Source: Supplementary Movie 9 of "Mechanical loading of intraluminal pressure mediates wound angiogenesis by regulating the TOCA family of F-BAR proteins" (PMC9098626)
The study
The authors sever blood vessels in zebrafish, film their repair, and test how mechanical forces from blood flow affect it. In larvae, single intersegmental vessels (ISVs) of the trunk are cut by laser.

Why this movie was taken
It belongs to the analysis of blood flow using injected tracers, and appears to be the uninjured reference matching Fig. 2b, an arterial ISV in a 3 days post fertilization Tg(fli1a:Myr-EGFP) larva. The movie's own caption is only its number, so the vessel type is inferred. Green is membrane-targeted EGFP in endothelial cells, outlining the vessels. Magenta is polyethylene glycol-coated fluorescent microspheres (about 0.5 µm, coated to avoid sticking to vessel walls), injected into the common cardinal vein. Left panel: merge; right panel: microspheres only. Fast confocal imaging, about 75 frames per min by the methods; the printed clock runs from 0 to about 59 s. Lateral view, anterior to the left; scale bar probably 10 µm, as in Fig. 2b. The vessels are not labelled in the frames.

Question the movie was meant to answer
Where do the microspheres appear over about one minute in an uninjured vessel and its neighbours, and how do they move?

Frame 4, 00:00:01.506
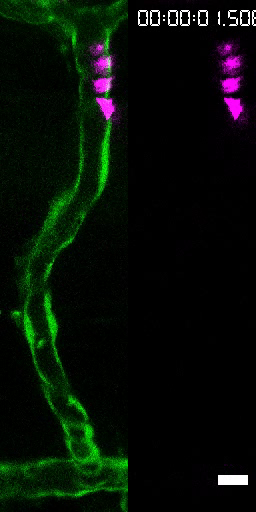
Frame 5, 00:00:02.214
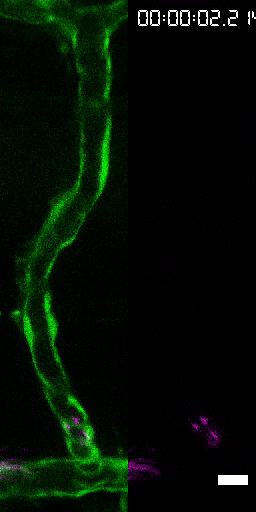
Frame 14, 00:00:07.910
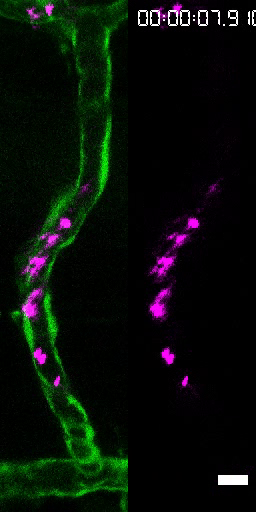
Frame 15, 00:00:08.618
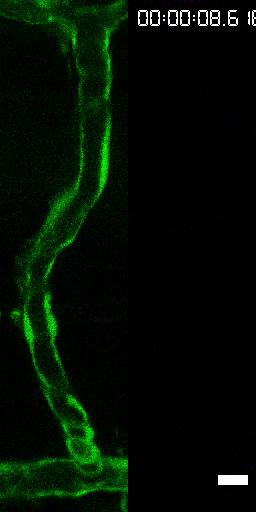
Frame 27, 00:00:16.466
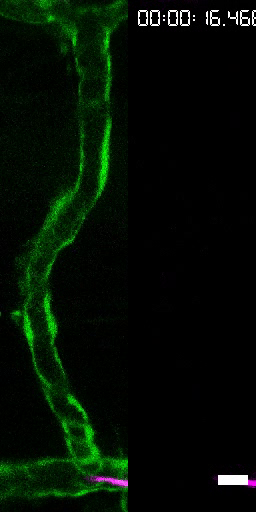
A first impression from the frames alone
The trains may be stroboscopic records of single beads, with blur at train ends reporting the depth sweep. Seen in frames: several trains are sharp and bright in one part and fade into diffuse spots at one or both ends. The fade is toward the bend in ventral trains (3.6, 33.6, 38.5 s), ventrally in some dorsal trains (5.8, 52.7, 55.6 s) and at both ends at 31.4 s. Separate beads at random depths should not grade so smoothly. Inference: each displayed frame may combine several planes taken in turn, so one moving bead is drawn once per plane and goes out of focus at the ends of the sweep. Spacing would then be a velocity trace within one frame, and the uneven gaps at 43.5 and 46.3 s would record heartbeat-driven acceleration. If the sweep direction is known, the blur order could also settle flow direction, which the frame-to-frame comparison could not. A vessel that leaves focus in places could produce some of this fading, and the side-by-side spots at 54.9 s argue that some trains hold several beads.

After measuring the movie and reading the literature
Bead trains may be one bead drawn repeatedly
Rows of bright dots in this one-minute blood-flow movie are best explained as moving tracer beads drawn again in successive depth slices merged into one frame, so dots should not be counted as beads, although whether a given row is one bead or several could not be tested.

The movie follows 0.5 µm beads carried by blood through an uninjured intersegmental vessel of one zebrafish larva. The vessel is empty in 40 of 84 frames and elsewhere often holds a row of spots. The first reader proposed that a row is one bead drawn repeatedly while the microscope stepped through depth. The decisive test, following one spot through raw planes, cannot be run: the planes, their number and their timing are not available. So whether a row is one bead or several remains untested.

What is seen favours plane-by-plane drawing. There are 21 rows of four or more spots. Neighbouring spots are more alike in brightness than shuffled ones (59.8 against 87.6±5.6), in 17 of 21 rows and under every setting tried. Correcting for position on the vessel leaves this intact (65.0 against 90.8), so a vessel that merely leaves focus is not enough. A lone bright spot is rare: 3 of 44 occupied frames.

The paper states the ingredients: the matching Fig. 2b is a z-projection, and Methods give resonant scanning with a fast piezo depth drive. A bead stalled in an injured vessel is one spot in 71 of 73 frames (Movie 8). In Movie 10, aortic pairs are fainter upstream in 24 frames and downstream in 5, as a repeated sweep in one direction could give.

Several results go the other way. Only 10 of 21 rows rise to one peak and fall, more than chance but under half. Close spots in frames 57 and 87 suggest several beads. Movie 10 shows only the base of its vessel, and 15 of 29 occupied frames hold one spot, so it does not repeat long rows. A second stalled site in Movie 8 shows two or more spots in 28 of 73 frames. Gap regularity is weak. I therefore put 95% on plane-by-plane drawing and 65% on one bead accounting for at least half of the rows.

Heartbeat and direction are not supported. The 7.7 µm gap means about 230, 460 or 930 µm/s for assumed plane times of 33, 17 or 8 ms, all below published peaks, so timing cannot be chosen. Gaps vary with place, and frame order is split 8 to 7.

The consequence is a caution for this movie: spots are not a bead count. The authors' qualitative statement that beads enter intact vessels is unaffected. The closest opened paper shows related scan-motion distortion in line scans (PMC6610068). This is a sampling artefact, not new biology.

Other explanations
1. Several beads travelling together, each drawn in one or more planes: about 30% as the main cause of most trains. For: 11 of 21 trains not single-peaked, close spots in 57 and 87, uneven arrivals (40 empty frames). Against: smooth grading; only 3 of 44 occupied frames hold a lone bright spot. Not excluded.
2. Vessel out of focus at fixed places: about 3% alone. Against: place does not predict brightness and grading survives place correction.
3. Duplicate or blended frames: about 1%. Duplicates are one-in-ten repeats.
4. Bead clumps: possible for large spots. Supplementary Fig. 3 shows one size peak near 0.5 µm before injection; clumping in blood is untested.
5. Uneven gaps record heartbeat: untested, about 35%. Median gap varies with place (18, 24, 33, 23, 32, 24 px from dorsal to ventral), and no plane time is known.
6. Blur order gives flow direction: not shown. Faint ends differ between trains; frame order was 8 ventral-then-dorsal, 7 the reverse.

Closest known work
Nearest opened: PMC6610068 (opened in part): laser scanning alters the apparent size and speed of moving blood cells with scan speed and direction. Same: moving object, moving scan. Differs: line scans in one plane, no repeats through depth.
PMC6490974 (opened): 1 µm beads tracked in 3D in 3 dpf zebrafish, about 600 µm/s on entering an ISV, aortic pulsation about 2 Hz. Differs: snapshot volume imaging.
PMC9251365 (opened in part): zebrafish vessel speeds by age, used for the speed check.
PMC1955438 (listed) and PMC7115883 (listed): not opened.
Left as new: only this instance, repeated drawing of flowing beads in a z-projected ISV movie. Six searches gave no paper on exactly this, but the principle is ordinary.

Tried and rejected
Fixed focus loss by place: rejected. Flow direction from frame order: 8 vs 7, uninformative. Direction from gap trend: both signs among dorsal trains. Gap regularity: modest, p up to 0.09. Single-peak test: 10 of 21, so not used as proof for most trains. Movie 8 upstream cluster as a stalled control: 28 of 73 frames show two or more spots. Streak count in the main movie: zero, but the scale bar hides the frame 27 streak, so it does not count. Model with assumed depth and focus: 3-29 spots per bead, cannot choose a timing.

